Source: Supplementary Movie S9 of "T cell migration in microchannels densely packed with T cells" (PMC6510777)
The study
The authors fill narrow PDMS microchannels (4 µm high, 15 to 80 µm wide, coated with ICAM-1) with activated mouse DO11.10 T cells at high density, and test how channel width and the tonicity of the medium affect how the cells move.

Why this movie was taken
It is the hypertonic condition in a 60 µm wide channel; other movies show normal and hypotonic media and 15 µm channels. The medium was changed to culture medium with 140 mM sucrose (about 420 mOsmol; normal is 280) for 1.5 h before imaging. Greyscale is widefield DiI fluorescence, a dye that labels the cells unevenly and gives a speckled pattern, so brightness differs between and within cells. Red arrows are local velocity vectors calculated by particle image velocimetry (PIV); they are an overlay, not a stain. Single panel, with the channel's long axis running horizontally. Frames are 15 s apart; the printed clock (mm:ss) runs from 00:00 to 06:30. Scale bar 15 µm.

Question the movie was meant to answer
How do densely packed T cells move in a wide channel in hypertonic medium, in speed, direction and local rotation, and does this depend on position across the channel?

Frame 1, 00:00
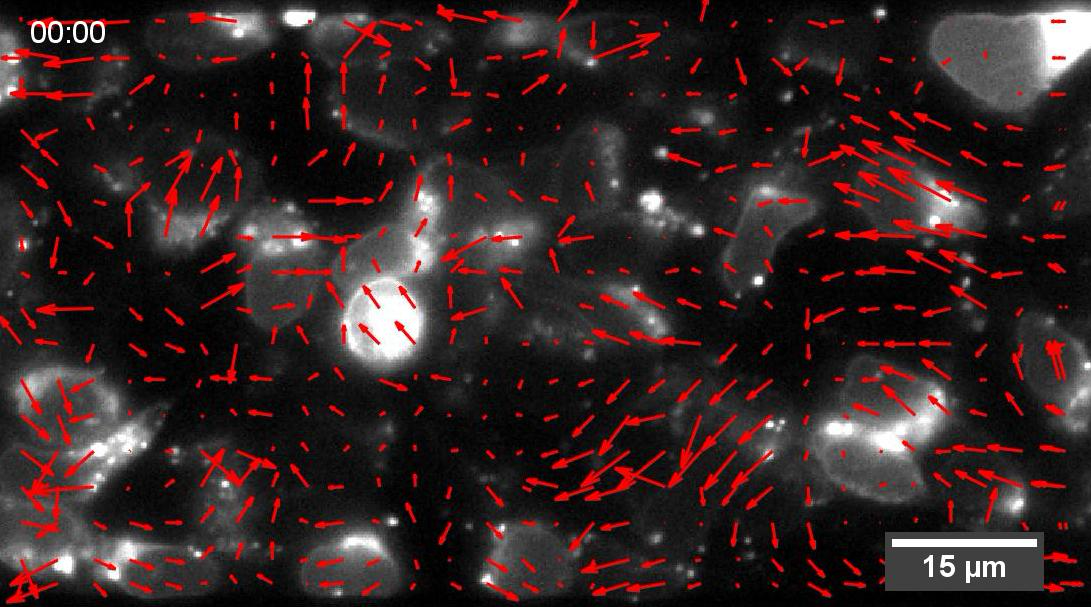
Activated T cells fill a 4 µm high channel, too low for them to pile up freely, so they crawl as a nearly single layer over ICAM-1. T cells normally grip ICAM-1 through the integrin LFA-1, push out an actin-rich front and contract the rear with myosin. At high density, each cell must also push past or follow its neighbours. Sucrose has been drawing water out of these cells for 1.5 h. That should shrink them, crowd their cytoplasm and perhaps loosen the packing, so the test is whether they still move fast, flow together or swirl, and whether the side walls matter.

At the start the cells are motile but not moving as one stream. Velocity vectors agree over patches about one to a few cells wide, then turn: one group heads along the channel, another obliquely toward a wall, and opposing flows meet near a bright, rounded cell. Several cells are elongated or bent, with DiI-rich membrane or vesicles gathered on one side, possibly the rear, which suggests polarity. Others are round, perhaps weakly adherent or dying. Dark areas may hold poorly labelled cells rather than gaps, so packing cannot be judged from brightness, and vectors there are less trustworthy.

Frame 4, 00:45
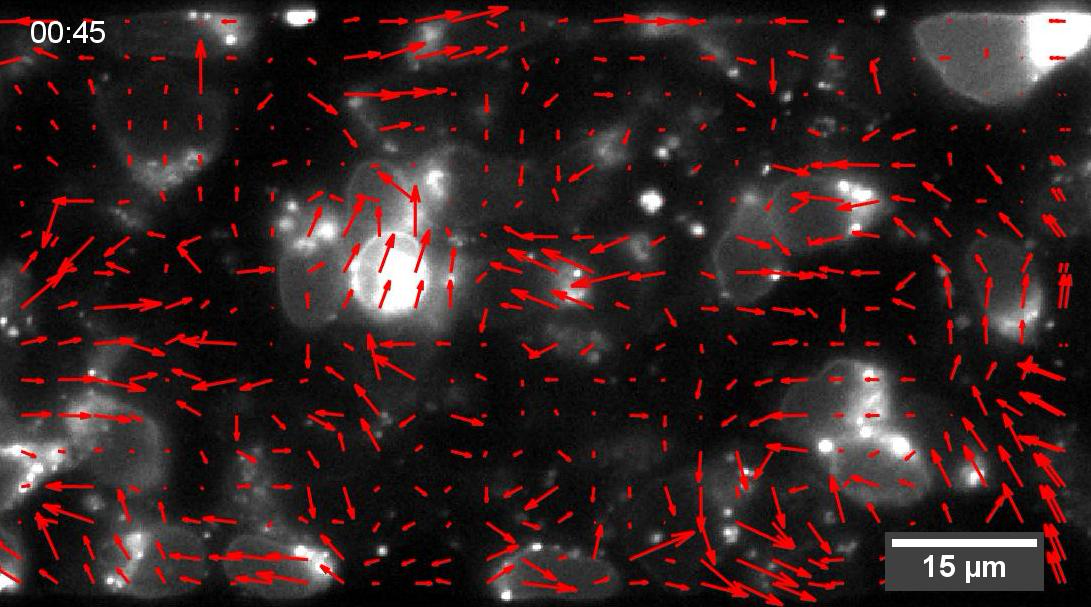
Hypertonic stress has not stopped these T cells: several still crawl as polarised individuals, covering roughly 8 to 11 µm in 45 s by my estimate. These are fast bouts, since activated human T cells on ICAM-1 average about 5 µm/min, in stop-and-go motion [PMC3428288]. The DiI-rich cap trails in the clearest runners, with the dim cell body ahead, which supports the earlier guess that it marks the rear, probably the uropod.

Steering is individual. The cell at the right end first heads along the channel, then turns across it, while a neighbour runs straight along the axis until it meets a bent, slower cell, which becomes broader, probably squeezed by the contact. At the lower wall, one cell stretches and slides along it while another shifts the opposite way, so the wall may align movement without setting its sense.

The upper cell of the lower-right pair advances as its partner stays nearly still, and the large cell at the upper wall hardly moves. The bright rounded cell drifts about 5 µm into its neighbours, perhaps pushed.

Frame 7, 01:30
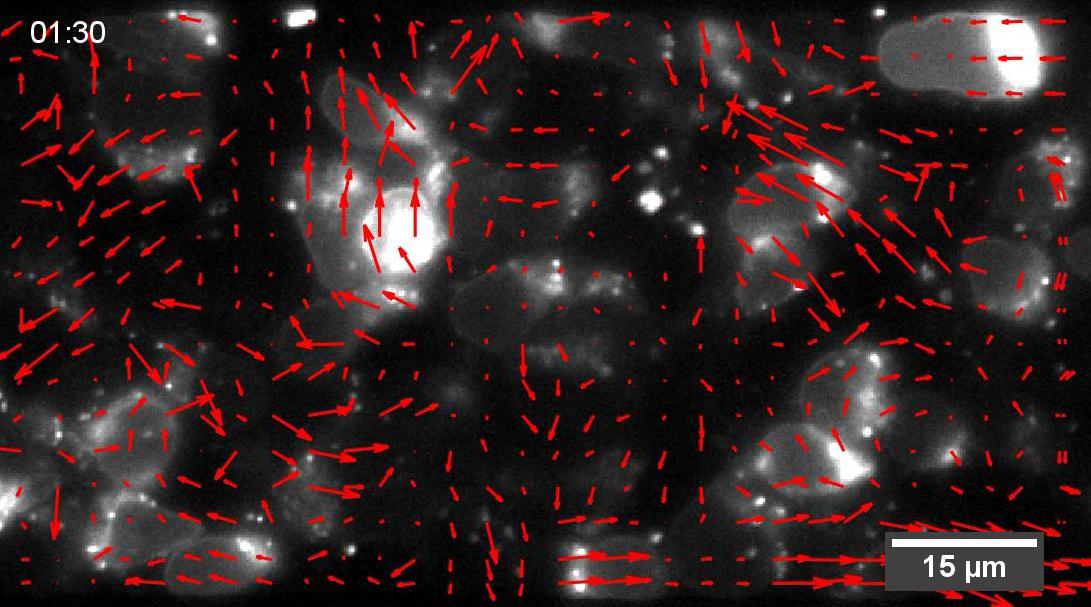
A small convoy of T cells is now forming beside the bright rounded cell, probably because each cell takes space its neighbour frees. A dim cell leads toward the upper wall, covering about 8 to 9 µm with its DiI-rich rear trailing. The bright cell follows by about 4 µm but stays round, so following and being pushed both remain possible. Another dim cell slips in behind it, crossing the convoy's path.

Walls seem to guide cells without choosing a direction. Two cells on the lower wall slide 5 to 6 µm in opposite senses, and the formerly sluggish large cell at the upper wall narrows, flattens against it and advances about 4 µm, its DiI cap drawing in behind.

Contacts also redirect or stall cells. The lower cell of the lower-right pair slips beneath its partner, running about 8 µm along the channel with its DiI cap swinging to the new rear, while the former axial runner stays pressed against its neighbour. Some long vectors lie in dark regions with no traceable cell, so they are weak evidence for swirling.

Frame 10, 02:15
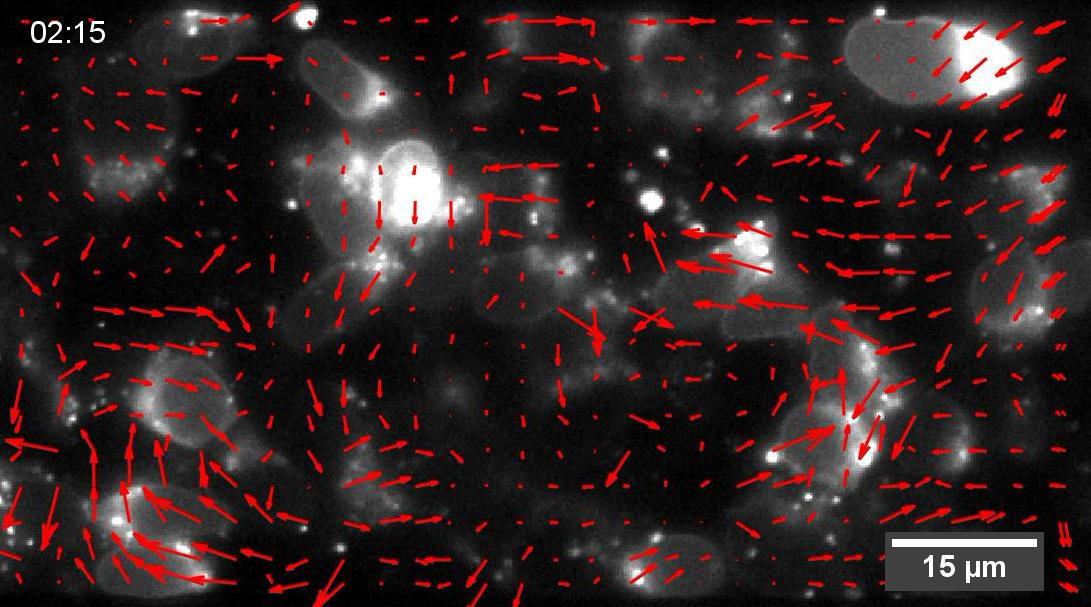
Two touching T cells make room by deforming and sliding past one another. The upper cell of the pair right of mid-channel, until now pressed against its partner along the channel axis, swings its front across the channel away from the upper wall and then along it. It stretches, and its DiI-rich rear travels about 10 µm in 45 s, mostly in the last 15 s. Its partner is displaced about 3 µm toward the lower wall and ends up flattened, touching a cell that stretches up from below, so contact probably helps shape the route.

Near the lower wall, one cell slides about 5 to 6 µm along it while the cell farther in moves about 6 µm the opposite way. These two traceable bodies support local clockwise shear, perhaps a brief swirl.

The convoy loosens: its leader slows near the upper wall, and the bright cell advances 4 to 5 µm, then slows, exposing a dim forward lobe that favours weak crawling. The lower cell of the lower-right pair stops after its run and slips 2 to 3 µm back toward its cap, now hemmed in by its partner.

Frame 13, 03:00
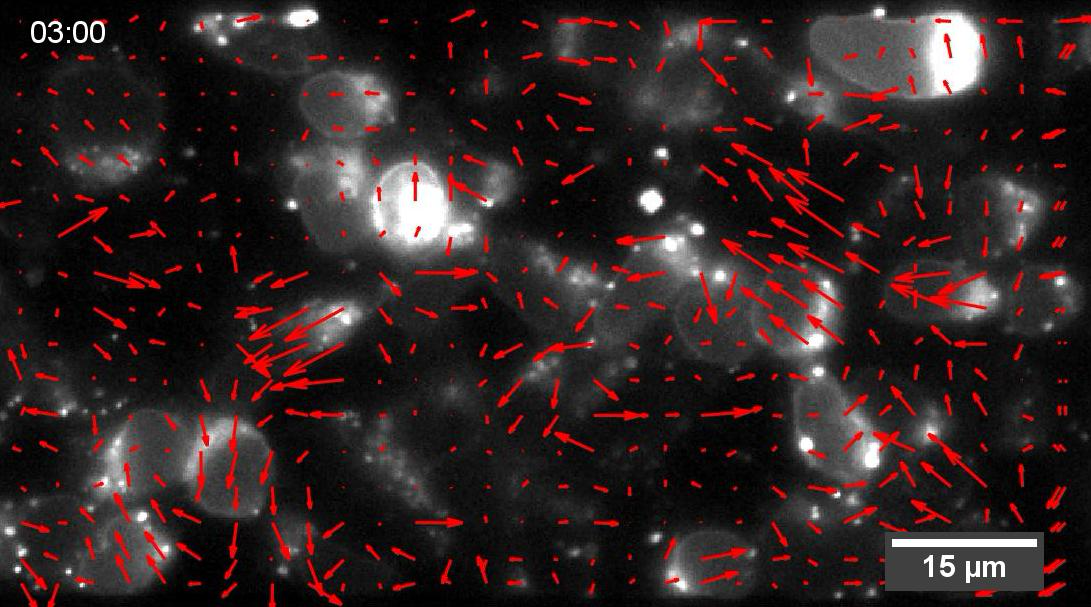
Mid-channel T cells now form a short file moving the same way along the axis. The upper cell of the lower-right pair slides about 6 µm from beneath its neighbours, rounding up behind a cell shifting the same way. Its former partner narrows into the vacated space, while another polarised cell follows from the right end, cap trailing. Probably each cell takes room opened ahead; contact could also align their fronts, without implying shared signalling. Here the long vectors match traceable bodies.

Near the lower wall at the left, the inner cell travels about 8 to 9 µm down toward the wall while its neighbour moves about 6 µm up past it. This continues the clockwise shear, making a two- to three-cell swirl more convincing.

The convoy stalls: its leader rounds up and the bright cell retreats about 2 µm, so being pushed remains plausible. The large cell at the upper wall and one at the lower wall advance 3 to 4 µm in opposite senses.

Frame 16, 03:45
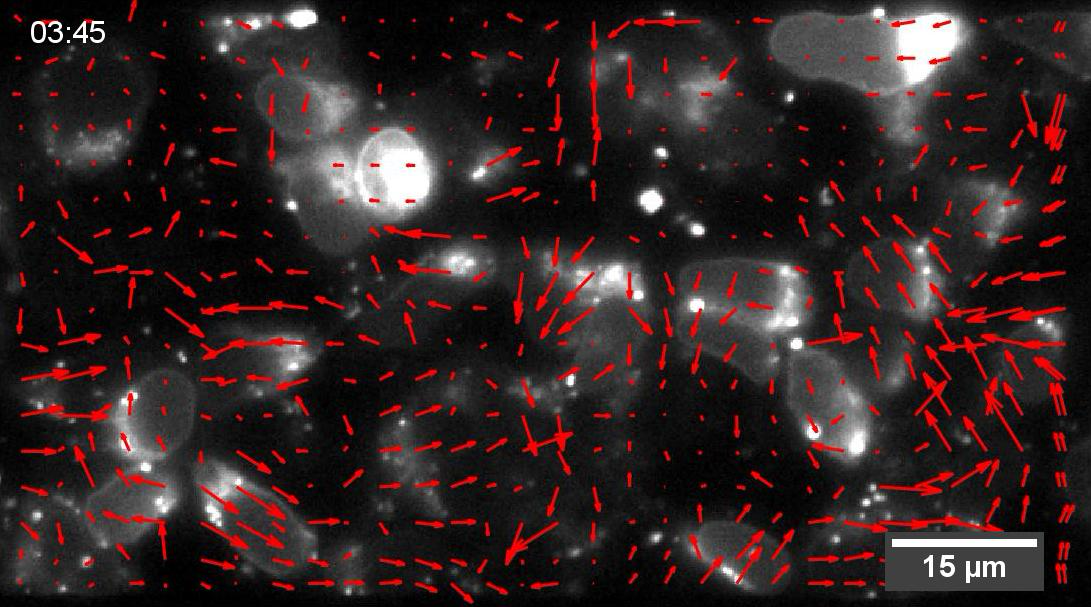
The two- to three-cell swirl near the lower wall is opening rather than closing, so I leaned too far toward rotation last time. Its inner T cell travels about 6 µm, stretches with its cap trailing, and veers away obliquely beside the wall instead of circling behind its neighbours. Those two still shift 4 to 5 µm up across the channel. Brief shear between independently steered cells now fits better than sustained rotation.

The mid-channel file moves unevenly, like a queue. Its front cell gains about 7 µm; the next stretches its front about as far over a dim neighbour while its rear gains only 3 to 4 µm. The follower covers most of its distance in the first 15 s, then broadens and slows, probably because its path is blocked.

The convoy restarts: its leader advances 4 to 5 µm, and the bright cell about 4 to 5 µm, its dim lobe ahead and no obvious pusher behind, which favours crawling. The cell that has been sliding along the lower wall tilts, and its DiI cap, until now behind it, spreads along its wall-facing side, so its polarity may be shifting. The large upper-wall cell advances 3 to 4 µm and lengthens only slightly.

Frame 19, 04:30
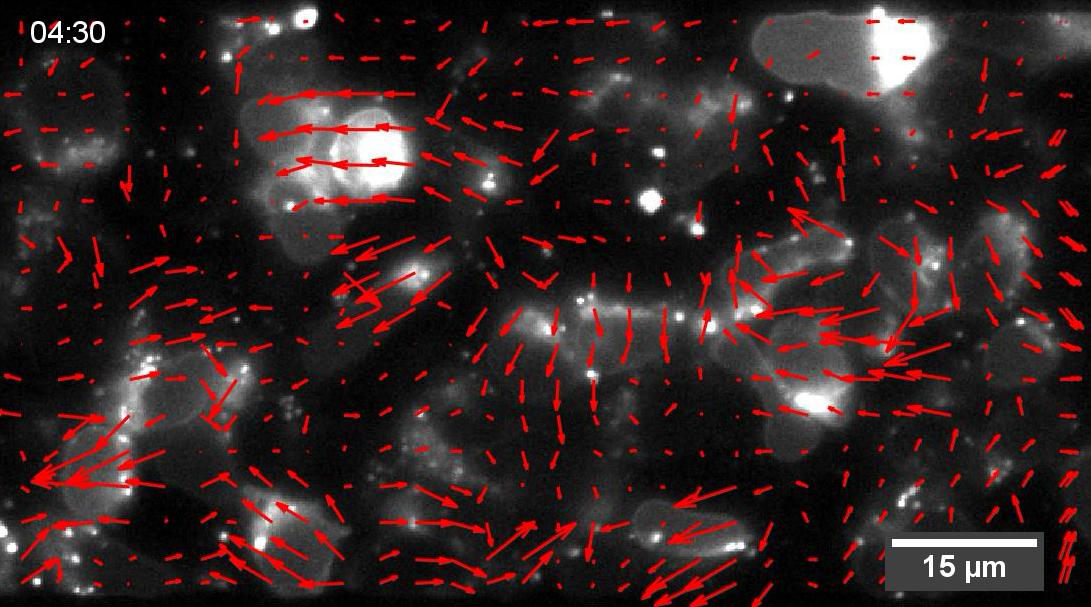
The mid-channel queue is breaking up as T cells steer around one another. The lower cell of the former lower-right pair squeezes a narrow front beneath the queue's second cell, then spreads into that space and draws its DiI-rich rear after it by about 6 µm; the follower makes no headway and slips back 2 to 3 µm. The overtaken cell thins and shifts backward toward the upper wall, its rear by roughly 7 µm, either pushed or starting to reverse. A dim rounded lobe appears beneath them on the lower-wall side, probably from a cell squeezed underneath. The file's front cell turns toward the lower wall, its DiI band on the opposite side, so following here was temporary.

At the left, two cells with opposite polarity, caps trailing, meet head-on and overlap. The cell below moves about 5 to 6 µm aside. The former swirl cell shortens and broadens beside the lower wall, probably blocked, which further weakens the case for rotation.

A wall guides a cell without fixing its polarity: the cell that slid along the lower wall lifts a few µm off it, its DiI cap passes along the wall-facing side to the opposite end, and it heads back about 5 µm. At the upper wall, the large cell's rear advances about 3 µm and its front under 2 µm, consistent with myosin-driven rear retraction after extension. The bright cell advances 2 to 3 µm, mostly late.

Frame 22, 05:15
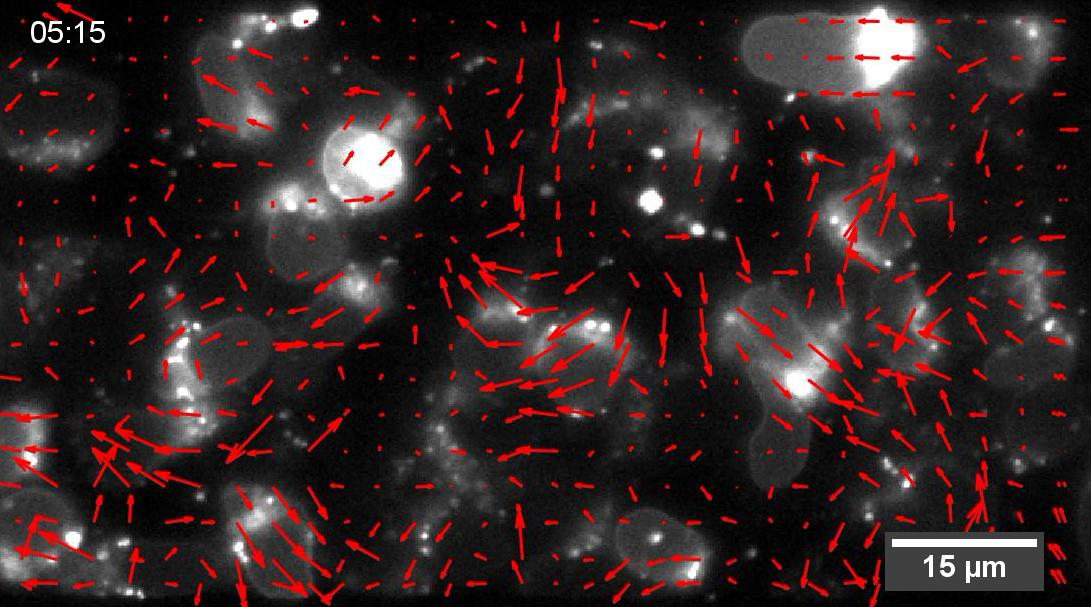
The T cells are clearing several contacts, partly by passing and partly by repolarising, so crowding delays them more than it traps them. At the left, the cells that met head-on slide past each other: one moves about 4 to 5 µm with its cap trailing, while the other's cap slips beneath it the opposite way. A nearby cell then runs about 9 µm along the channel, so hypertonic medium still permits fast crawling.

The mid-channel queue separates. Its front cell pulls in a stretched rear by about 7 µm, mostly after the first 15 s, probably through myosin contraction. The overtaken cell rounds up and moves about 7 to 10 µm back and toward the upper wall, DiI now behind it, which favours active reversal. Beneath the cell that overtook it, the dim lobe pushes about 3 µm farther toward the lower wall through a narrower neck, probably a cell front squeezing out of a tight gap, though a bleb is possible. The cell that turned round at the lower wall mainly retracts, its rear by about 5 µm.

The convoy also ends. Its leader advances about 6 µm; the bright cell follows about 1 to 2 µm, then drifts back despite the freed space. Space ahead is therefore not enough to make a cell follow.

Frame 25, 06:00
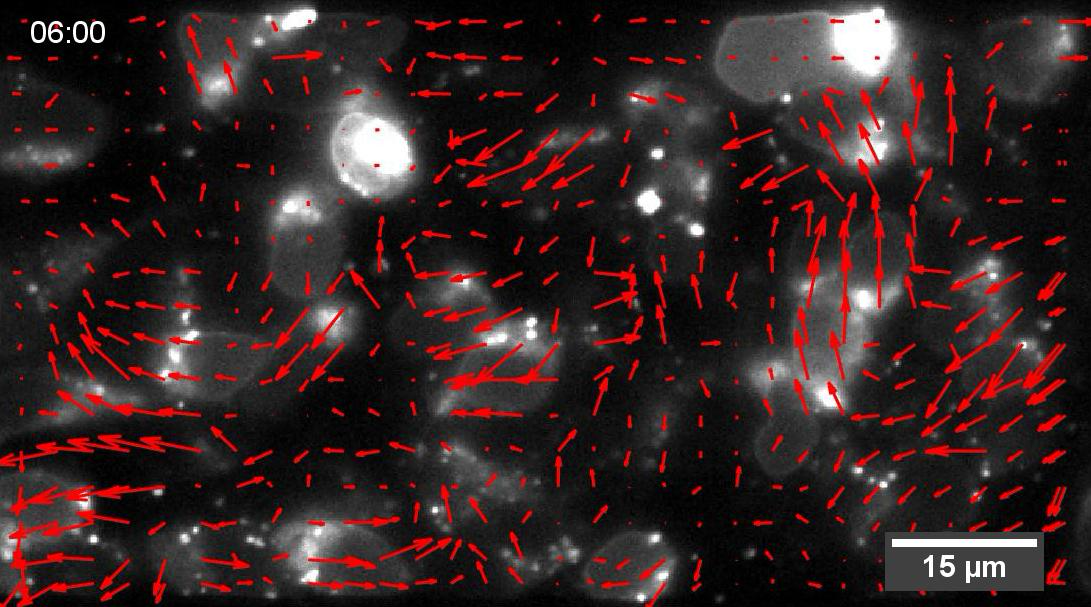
T cells right of mid-channel now align across the channel rather than along it. The overtaken cell keeps its DiI-rich cap behind and travels about 8 µm until it spreads against the slow cell at the upper wall, so it is actively crawling. A second cell first runs along the axis into its neighbour, then turns to head the same way, and that neighbour stretches alongside it late in the interval. Contact and newly freed space probably steer them together, as in the earlier file, giving brief, local alignment of two to three cells. The dim lobe beneath them extends slightly until 05:30, necks to about 2 to 3 µm at 05:45, then draws back 2 to 3 µm; a DiI cap now shows at its other end, so it is more likely a squeezed cell than a neighbour's bleb.

Near the lower wall, a cell meets the wall and turns to slide along it, its cap trailing by about 7 µm, while an elongated cell farther in runs roughly 10 µm the opposite way. This shear is opposite in sense to the earlier clockwise one, arguing against a persistent swirl. The bright cell barely moves, though its former leader's rear pulls away by about 7 µm.

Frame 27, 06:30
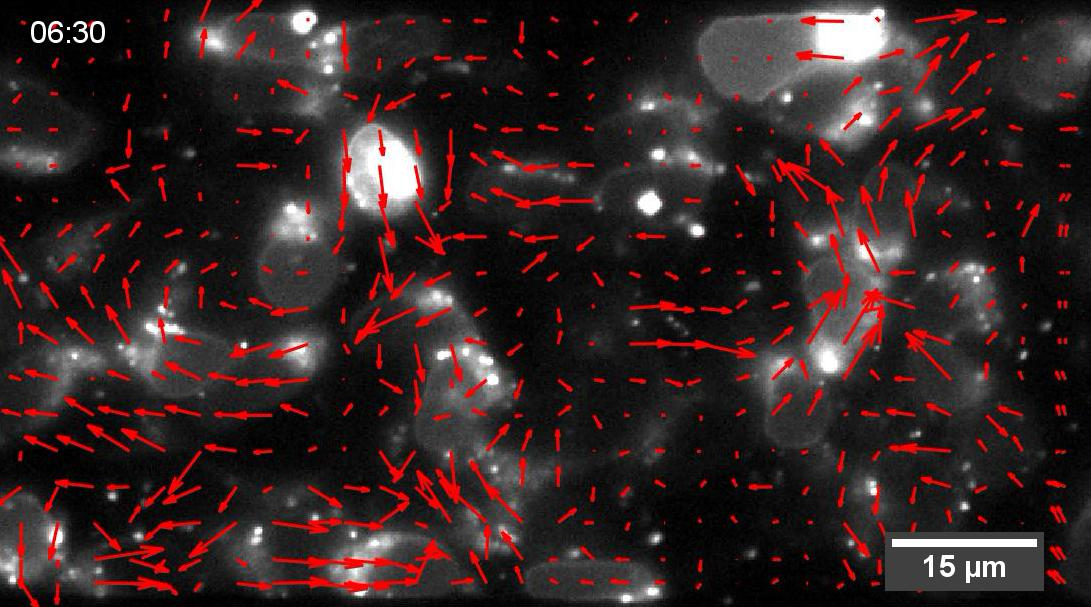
The T cells are still crawling and re-steering one by one, with no shared direction by the end. On the lower wall, two cells converge: one slides about 6 µm, its DiI-rich cap trailing, while the other, which turned round earlier, changes from rounded to elongated, pushing its front a similar distance toward it with its cap left at the far end. This supports the wall as a guide for the axis but not the sense of movement.

Away from the walls, a mid-channel cell turns from the channel axis obliquely toward the lower wall; its cap swings behind and travels about 6 µm. The group crossing right of mid-channel is uneven: one cell's cap advances about 4 µm, while the dim cell below rounds up, drawing in its lobe by about 3 µm, and the one ahead spreads under the large upper-wall cell, probably blocked.

The bright cell drifts about 2 to 3 µm back toward mid-channel, mostly late. Over the movie, hypertonic stress does not abolish crawling, which shows brief local alignment and shear rather than sustained rotation; whether it slows the cells cannot be read from this condition alone.

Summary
Activated T cells, confined almost to a single layer on ICAM-1 and exposed to sucrose for 1.5 h beforehand, remain polarised and motile. Most readable cells extend a dim front and drag a DiI-rich cap, probably the uropod; the usual explanation is actin-driven protrusion, LFA-1 grip and myosin contraction, none of which is labelled here. By 00:45 the fastest cells cover 8 to 11 µm in 45 s.

Neighbours repeatedly block, squeeze and redirect them. A convoy forms by 01:30, stalls at 03:00, restarts by 03:45 and has dispersed by 05:15. A mid-channel file appears at 03:00, then breaks up from 04:30 as a cell from the side squeezes in and others turn or reverse; a dim cell is squeezed out beneath them through a narrow neck (04:30 to 06:00). Shear near the lower wall looks like a small swirl at 02:15 to 03:00, but opens by 03:45 as one cell veers away. Cells at the walls slide along them in either sense, and one reverses between 03:45 and 04:30. At 06:30, cells are still re-steering individually, with local alignment but no common stream.

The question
Speed: median local velocity is about 5 µm/min, with bouts of roughly 11 to 15 µm/min (00:45) between stalls. Measured the same way, the normal-medium 60 µm field gives about 11 µm/min and the hypotonic field about 5, so both tonicity changes go with slower movement. This is one field each, with few bright cells.

Direction: motion agrees over about one cell; velocity correlation falls to about 0.3 at 7 µm and 0.1 at 10 µm. Near the walls, motion along the channel is about twice that across it, against near equality inside, so walls guide the axis. They do not set a shared sense here: net flow beside the walls is under a sixth of mean speed, against roughly half in the normal field and two thirds in the hypotonic one. Wall streams are therefore weak or missing in this hypertonic field. Mid-channel cells drift slightly, at 1 to 2 µm/min, in the sense of the file.

Rotation: it is local and brief (clockwise shear at 02:15 to 03:00, opposite at 06:00), and averaged rotation has no stable sign at any position. Speed shows no clear wall effect. Replicate channels are needed to attribute these differences to tonicity.

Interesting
1. The unusually large upper-wall cell is slow but persistent: its front advances about 24 µm over the movie, under 4 µm/min, almost without turning. Wall contact may stabilise polarity, or it may be a distinct, larger blast. Against a general wall effect, a lower-wall cell moves about 20 µm one way by 03:45, shifts its DiI cap to the opposite end and returns about 14 µm. The motions are clear; the cause is uncertain. Tracking many wall and interior cells by size, and varying ICAM-1 on the side walls, would separate these.

2. A cell squeezed and overtaken at 04:30 has its cap behind it by 05:15 and crawls about 8 µm away by 06:00. Contact may trigger repolarisation rather than merely block movement, but the lower-wall cell reverses without an obvious collision. I am confident of both reversals, less so of their triggers. Imaging F-actin and myosin reporters during collisions, against spontaneous turns in sparse channels, would test it.

3. Slowing in both hypertonic and hypotonic fields hints that these cells work best near normal volume, or that packing changes in both. In neutrophils, swelling instead helps: mild hypoosmotic shock restores speed when swelling is blocked [PMC11219036]. My confidence is low, because volume and density are not measured here. Matched densities, single-cell volume measurement and a return to normal medium would test it.

